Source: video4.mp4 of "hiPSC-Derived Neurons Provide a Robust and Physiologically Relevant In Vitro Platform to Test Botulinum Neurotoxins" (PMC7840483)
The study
The authors culture human neurons derived from induced pluripotent stem cells to test botulinum neurotoxins. In one part, motor neurons (iCell Motor Neurons) are plated on human immortalized myoblasts (AB1167c4), which are grown to form myotubes, and kept together in 96-well plates for 15 days. Wells are filmed before and after adding tetrodotoxin, tubocurarine, active botulinum toxin A or an inactive form.

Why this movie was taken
Labels read "Contractions recording" and "Control condition", first "BASAL", then "6h after". It is most likely a coculture given no active drug; the file has no caption, so the exact control (no addition or vehicle) is unsure. Single panel, grey phase contrast with no fluorescent marker, 10X objective, 37°C and 5% CO2. The methods give 1 min 30 s recordings, one image every 600 ms; playback speed and how many original images are kept are unknown. The two recordings are shown one after the other, with a gap of hours between them. No scale bar or clock.

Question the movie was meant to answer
What movement, if any, is seen in each recording, where and how often, and how do the two recordings compare?

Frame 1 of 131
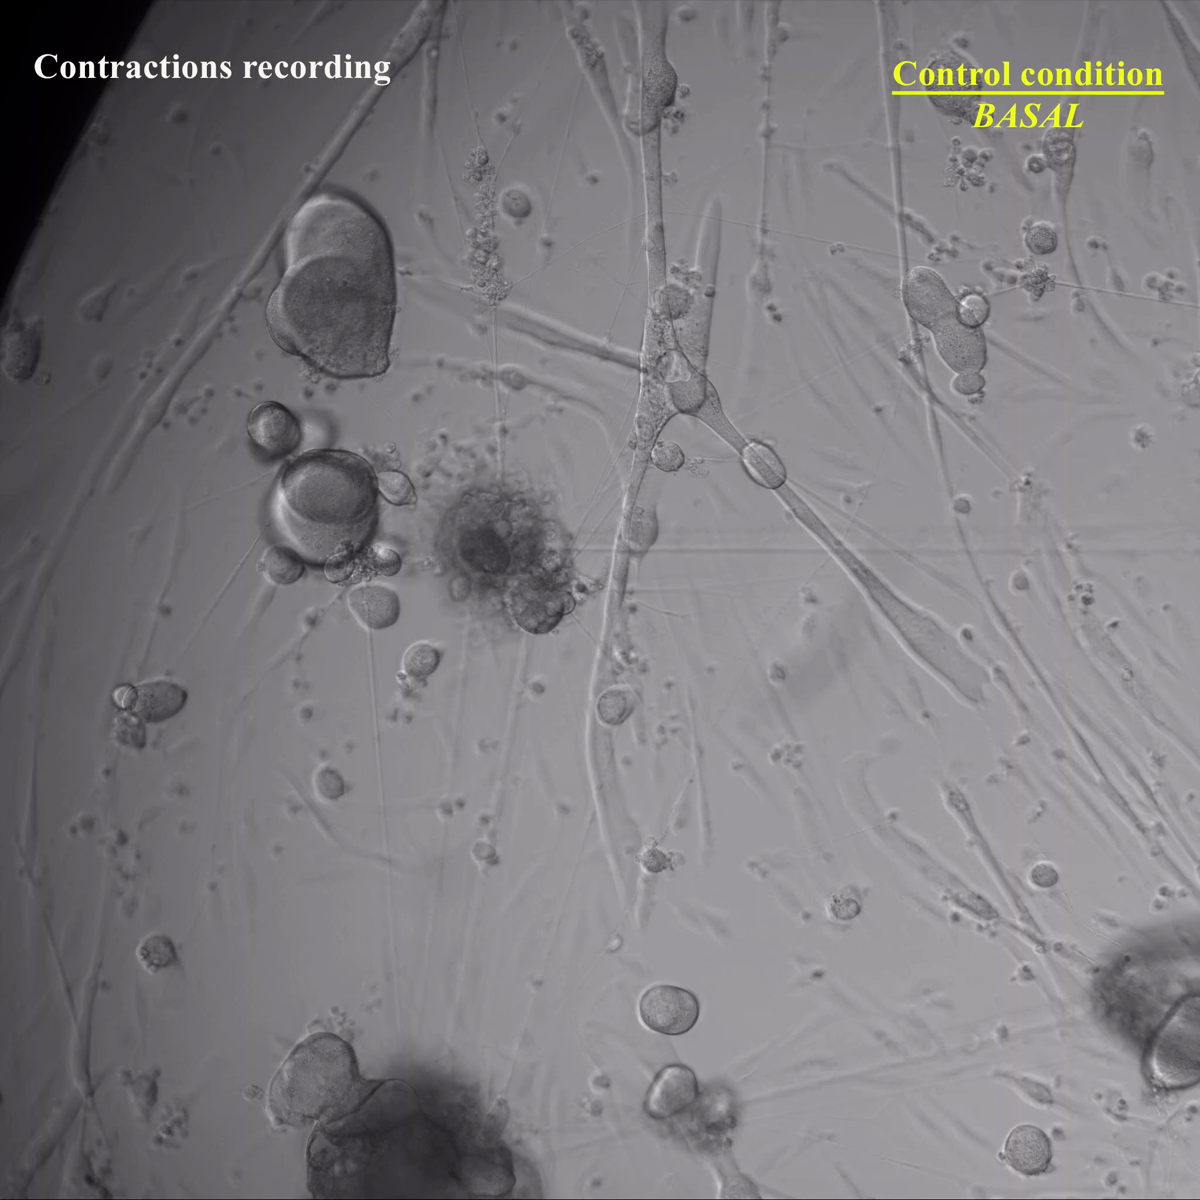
This coculture rebuilds the human motor unit in a well: iPSC-derived motor neurons grow over myotubes, the multinucleate muscle cells formed when myoblasts fuse. Normally a motor neuron's action potential triggers SNARE-dependent release of acetylcholine, which opens nicotinic receptors on the myotube. The resulting depolarization makes the sarcoplasmic reticulum release calcium, and actomyosin shortens the cell. Twitching can therefore report transmission, although cultured myotubes can also fire on their own, so movement alone does not prove neural drive. The study's drugs test successive steps: tetrodotoxin blocks sodium-channel spikes, tubocurarine the receptors, and botulinum toxin A cleaves SNAP-25 to stop release. This control should show how much activity persists or drifts over 6 h without them.

At baseline, long myotubes are spread across the well, including a branched one whose arms meet at a central junction and one of whose arms ends in a broad, flared tip. Fine, taut threads crossing between cells are probably neurites, and the dark, granular clumps are probably neuronal aggregates; without markers, neither is certain. Large smooth, rounded bodies may be myotubes that have detached and balled up, and scattered granules suggest some cell death. Neither contraction nor working synapses can be judged from a single still.

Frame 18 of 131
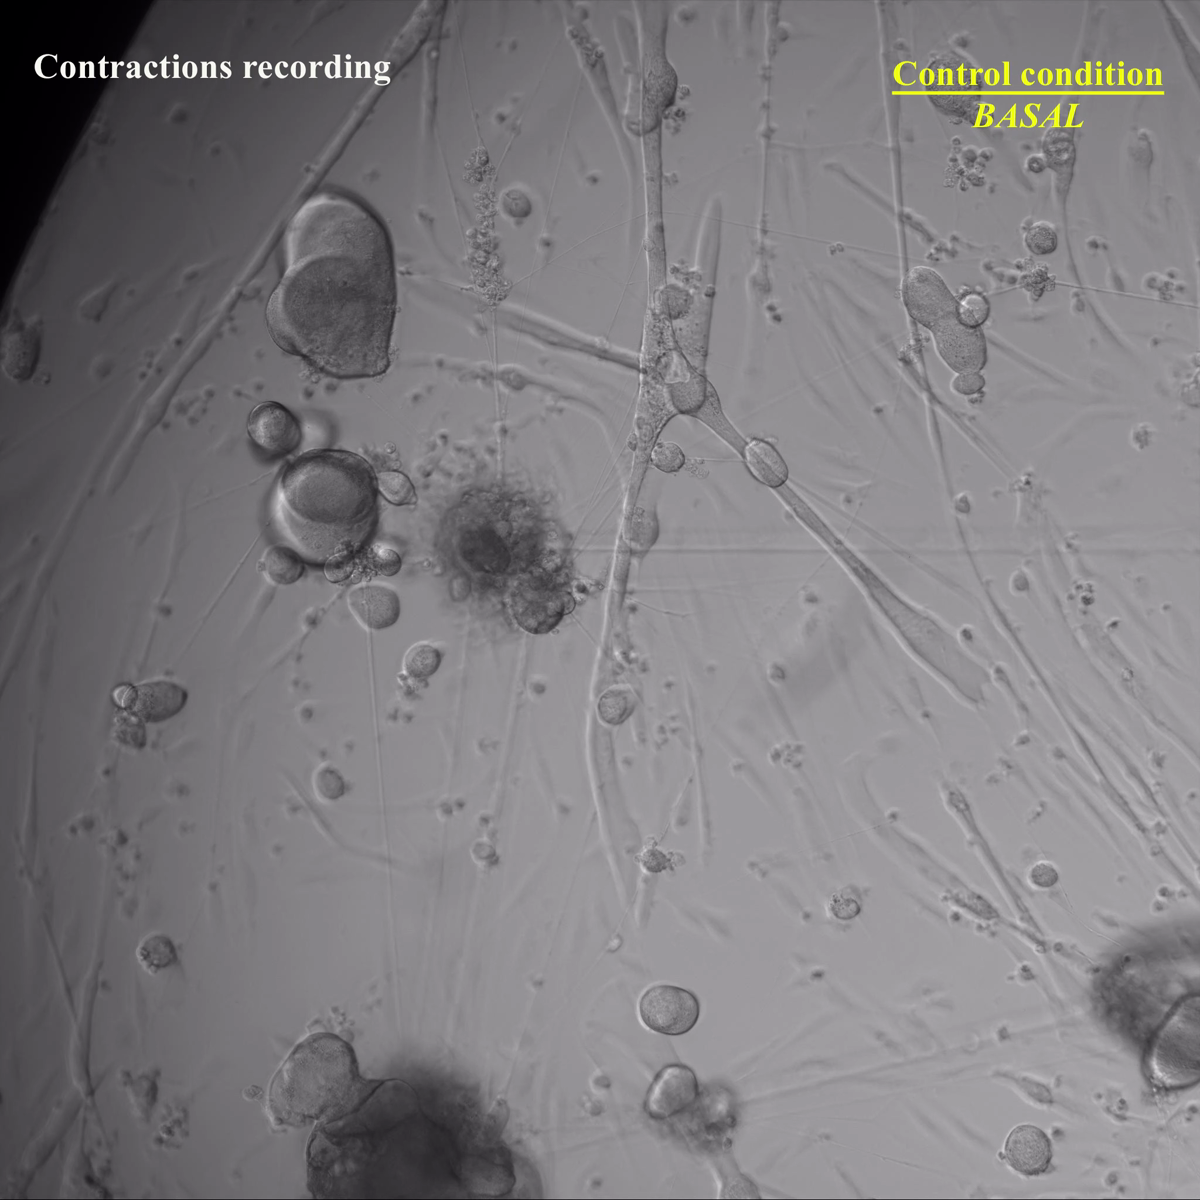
The muscle is already twitching, weakly and irregularly, in two separate myotubes. A long myotube near the well edge shortens near frame 7 and again at frames 14–15. Each time it tugs on a chain of granules tied to it by fine threads, so contraction in one cell is passed on mechanically along the threads. The branched myotube first sways slightly along the arm opposite its long lower arm (near frames 4 and 7). At frame 14 it tenses as a whole, holds for about three frames, partly relaxes, and pulls hard again at frame 18.

At frame 18 the junction is drawn toward the lower arm, while the oval swelling on the flared-tip arm jumps sideways by roughly a tenth of its width; the flared tip stays anchored. Calcium-triggered actomyosin shortening between fixed ends would produce this, pulling a bowed arm straighter, and cells elsewhere in the field hold still, so the stage is not moving.

The two myotubes start together at frame 14, yet the edge cell acts without a whole-cell pull of the branched one at frame 7, and the branched cell acts alone at frame 18. A shared motor-neuron burst could explain the coincidence, but so could chance or a mechanical link. The second pull before full relaxation suggests closely spaced activations.

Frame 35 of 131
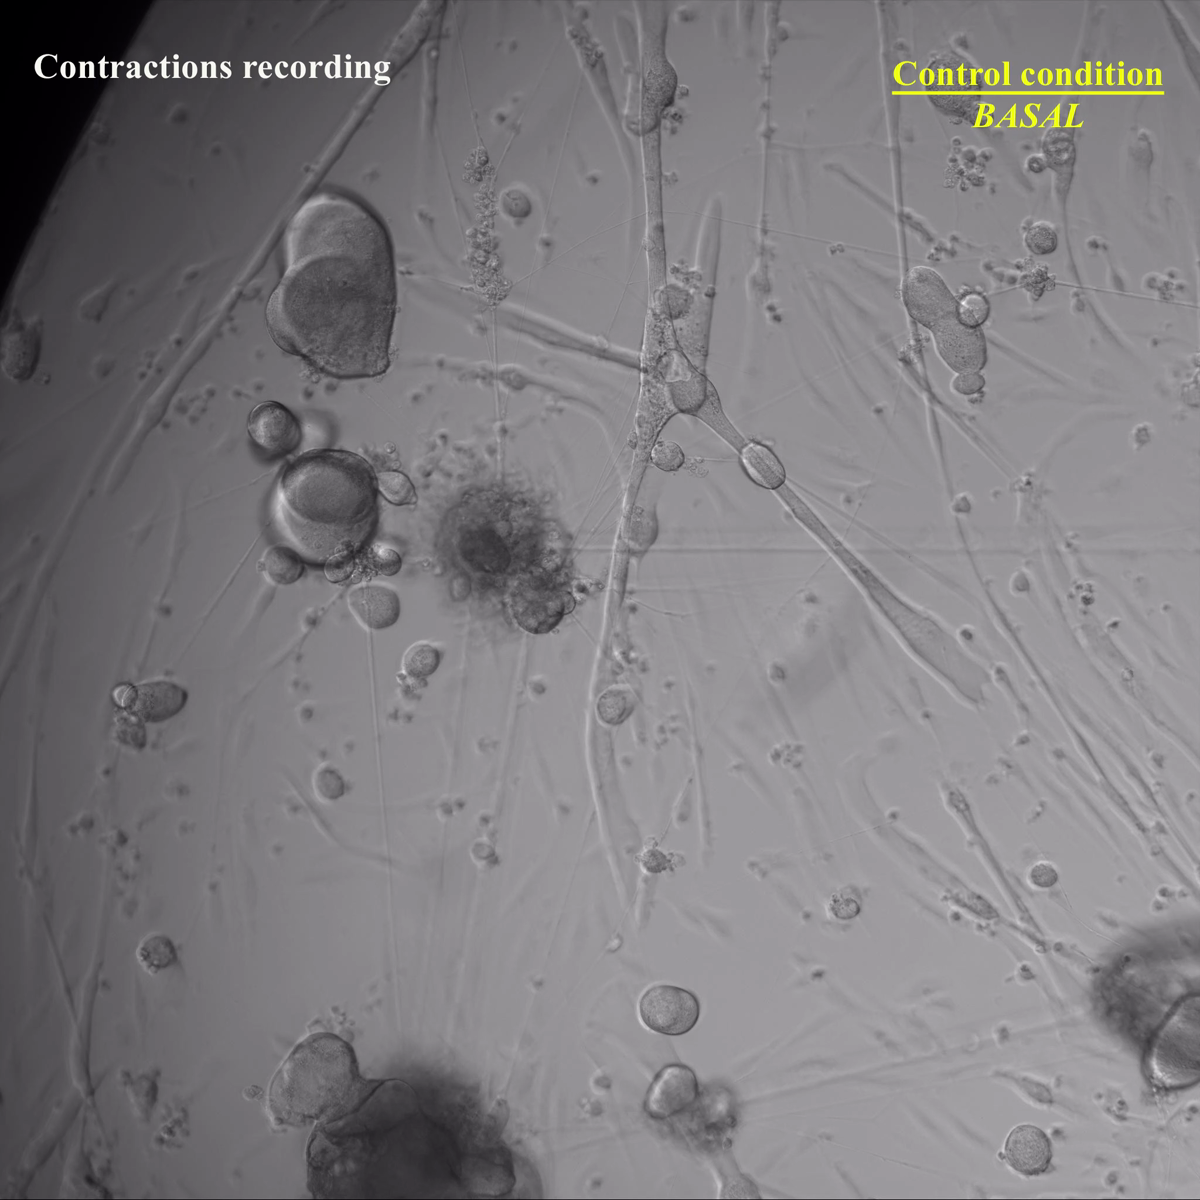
The branched myotube relaxes from its strong twitch and, after a quiet spell, tenses again. Its oval swelling is most of the way back one frame after the pull and at rest by about frame 21, as calcium re-uptake and elastic recoil would allow. The arm opposite the lower arm sways back the other way around frame 20, then settles, which could be recoil or a weak local contraction of its own.

From frames 32 to 34 the cell pulls a second way: tension builds over about three frames, the junction again creeps toward the lower arm, and the swelling moves only about a third as far as at frame 18. By frame 35 everything is back in place. This slower, weaker pull resembles the one at frames 14–17 rather than the abrupt twitch, perhaps because a short run of activations holds calcium up, or because less of the cell is recruited.

The shift is reversible, the junction and arms take part together, and neighbouring cells do not move, so migration and stage drift are unlikely. The long myotube near the well edge stays quiet through this stretch, so the two cells are not locked together. Whether acetylcholine release or the muscle's own excitability drives them cannot be told from movement.

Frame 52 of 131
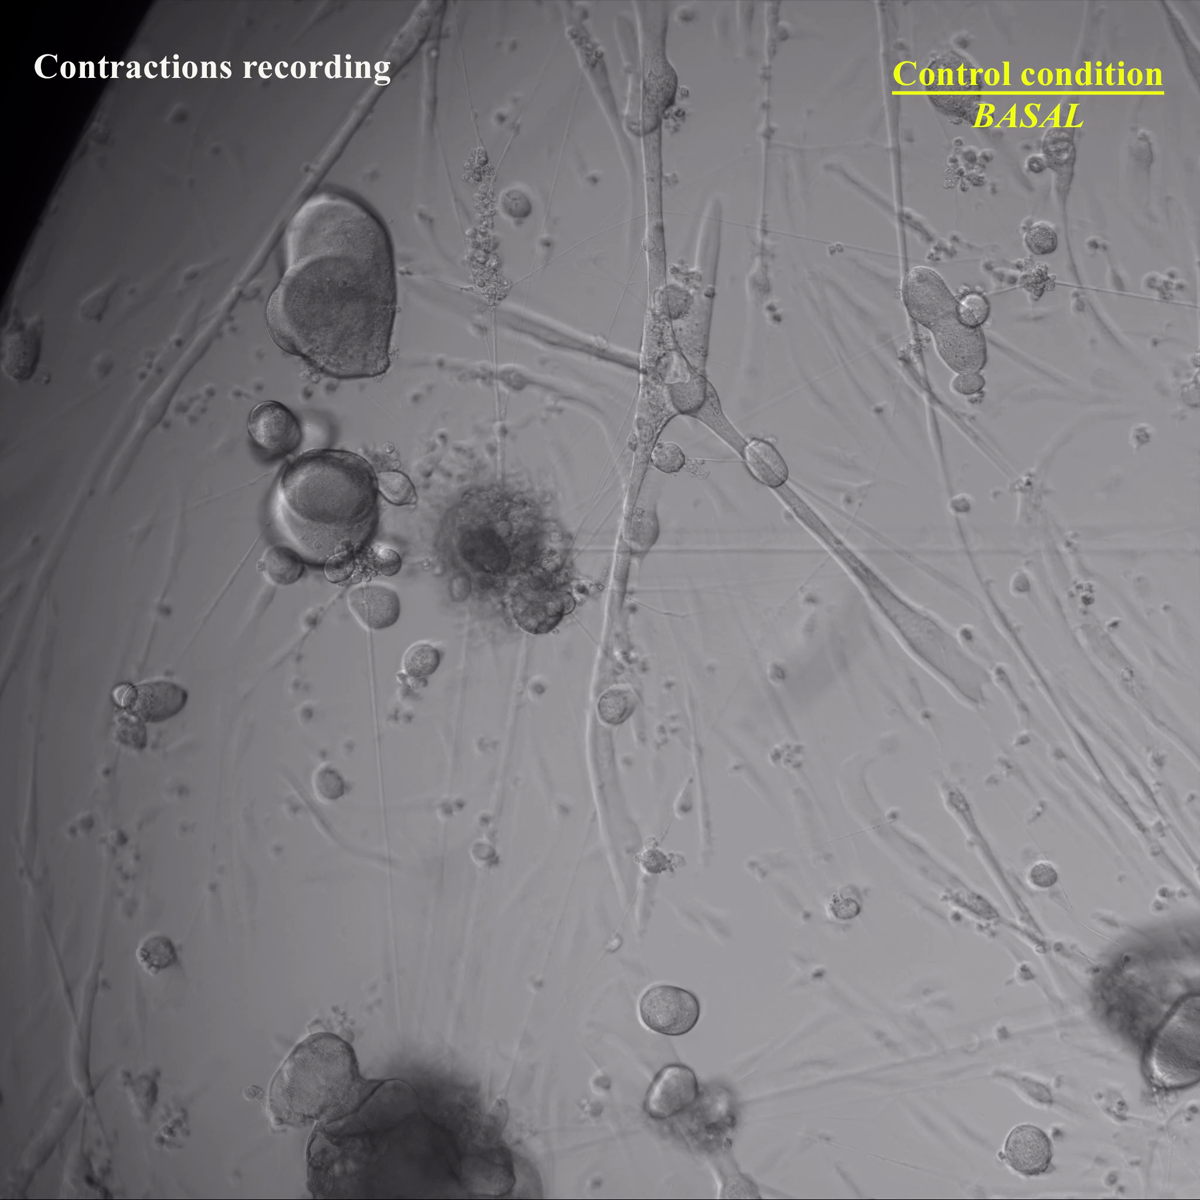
The branched myotube becomes more active, with three strong, abrupt twitches in this stretch, at frames 39, 46 and 52, and a weaker pull at frames 42–43. Each strong twitch moves the oval swelling sideways by about the same amount, roughly a tenth of its width, with its lengthwise lines fading as the arm rolls or lifts, and the cell is nearly back to rest in the next frame where that frame is within view. The even size suggests that the same muscle machinery is being triggered each time, close to all-or-none, as expected of a muscle action potential.

The movement is not confined to one arm. The junction and the small rounded cell beside it are drawn toward the lower arm, the opposite arm slides toward the junction, and only the flared tip stays anchored. The lower arm probably supplies much of the pull, with the flared-tip arm tightening or straightening as it does. Neighbouring myotubes and the large clumps show almost no matching shift.

The intervals between pulls are now only three to six frames, far shorter than the long pause before frame 32. That clustering fits a burst of intermittent motor-neuron input, or a phase of raised muscle excitability; the movement itself does not separate them.

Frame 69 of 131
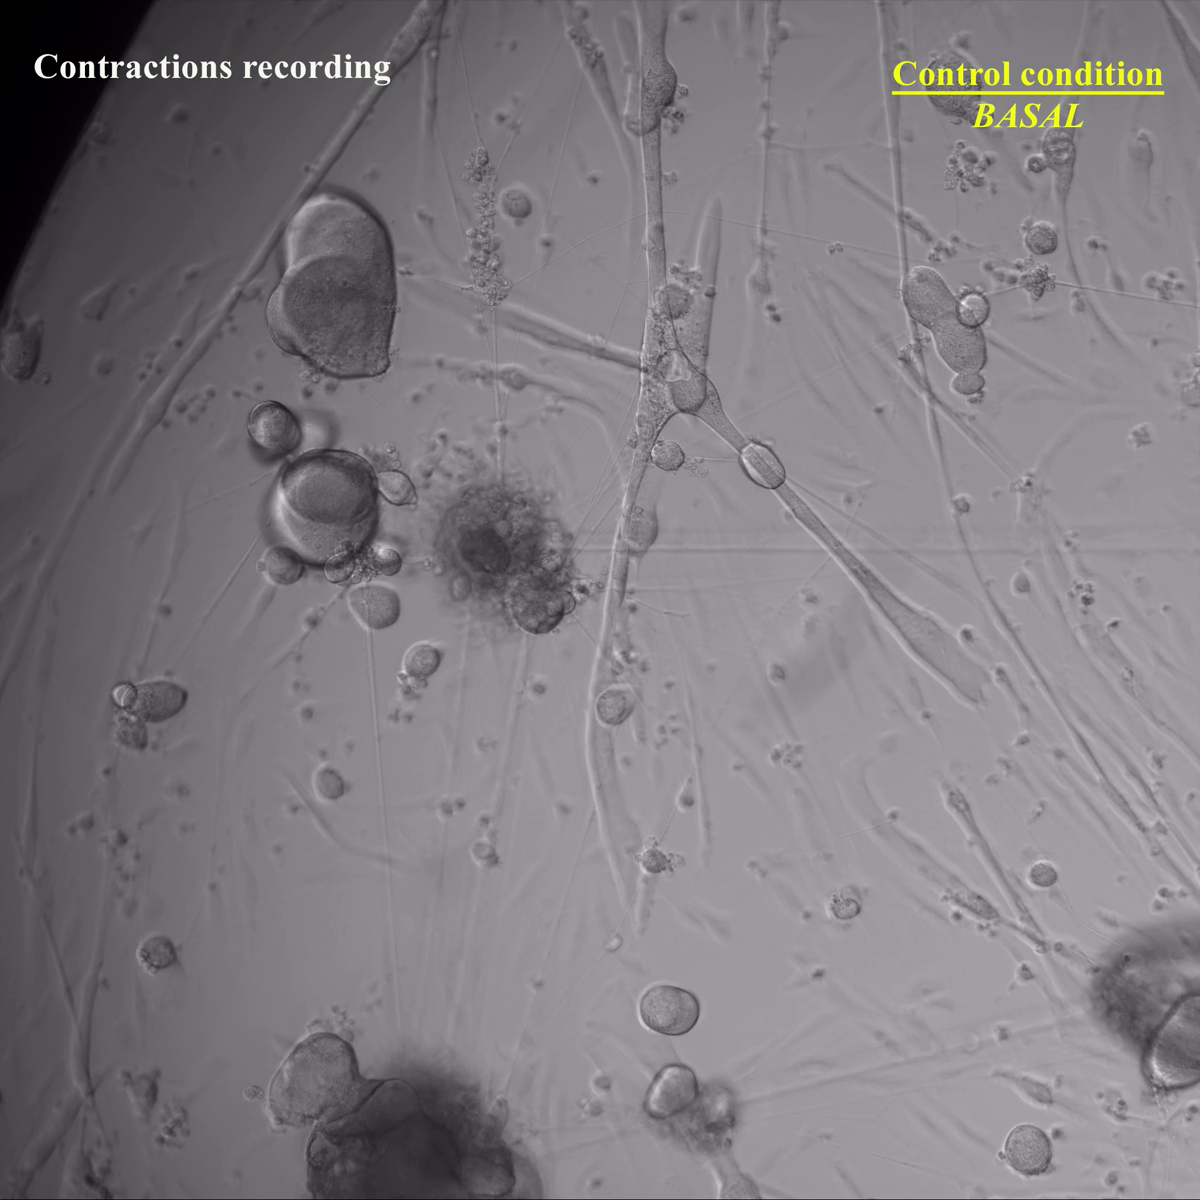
The branched myotube relaxes from the frame 52 twitch within about one frame and then falls largely silent. Its oval swelling is back at rest by frame 53, with its lengthwise lines distinct once more. Recovery this quick suits calcium re-uptake, cross-bridge detachment and elastic recoil rather than migration or lasting remodelling.

One more very weak pull follows at frame 56, too small to class with the earlier twitches. After that, the junction and the small rounded cell beside it keep creeping very slowly away from the lower arm, opposite to the direction of each twitch. This probably reflects residual tension or stretched adhesions easing once the repeated pulls have stopped.

The long myotube near the well edge gives a faint twitch at frames 64–65, again nudging the granule chain tied to it, while the branched cell does not respond. Activity therefore comes in clusters separated by pauses, and the two cells can act independently. A pause could reflect motor neurons between bursts, failed transmission or less excitable muscle, and brief twitches could still fall between images.

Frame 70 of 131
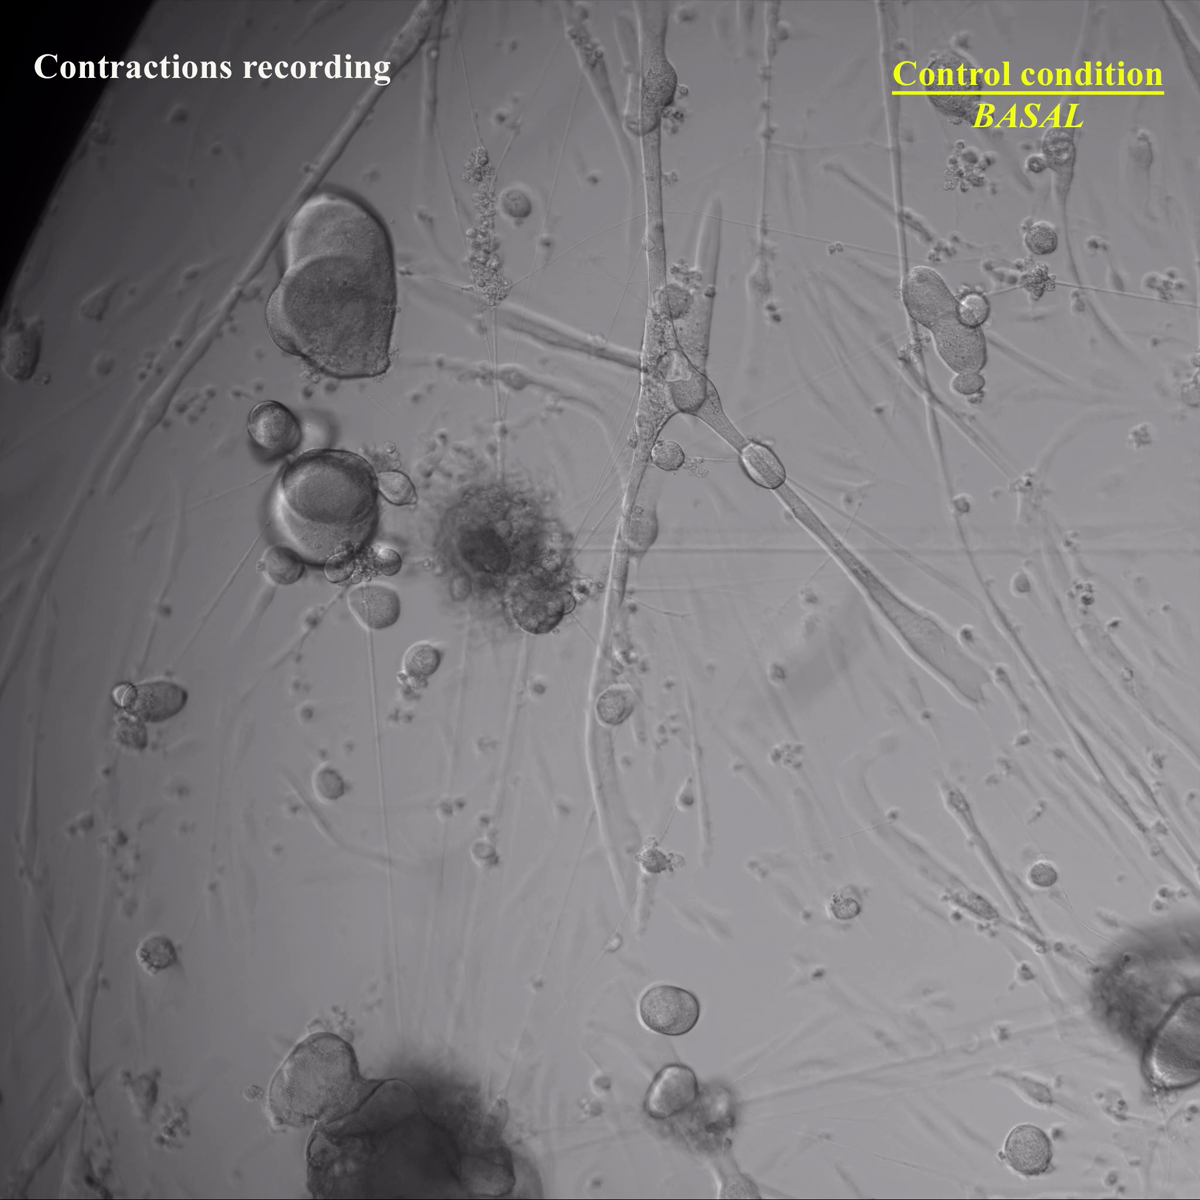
The coculture stays at rest across this single-frame step of the baseline. The branched myotube's oval swelling keeps its resting position, with its lengthwise lines distinct, and its junction, long lower arm and the fine threads beside it hold their places, so there is no sign of shortening or of a tug passed between cells.

This is what relaxed muscle should look like: with cytosolic calcium presumably low, few cross-bridges form, and adhesions and passive elasticity hold the cells in shape. The baseline ends in a pause, after seven clear pulls by the branched myotube, four of them strong and abrupt, and at least two twitches of the myotube near the well edge. The pulls were irregular and clustered, so a quiet ending does not mean that the motor units have failed. This resting layout is the reference for the 6 h recording.

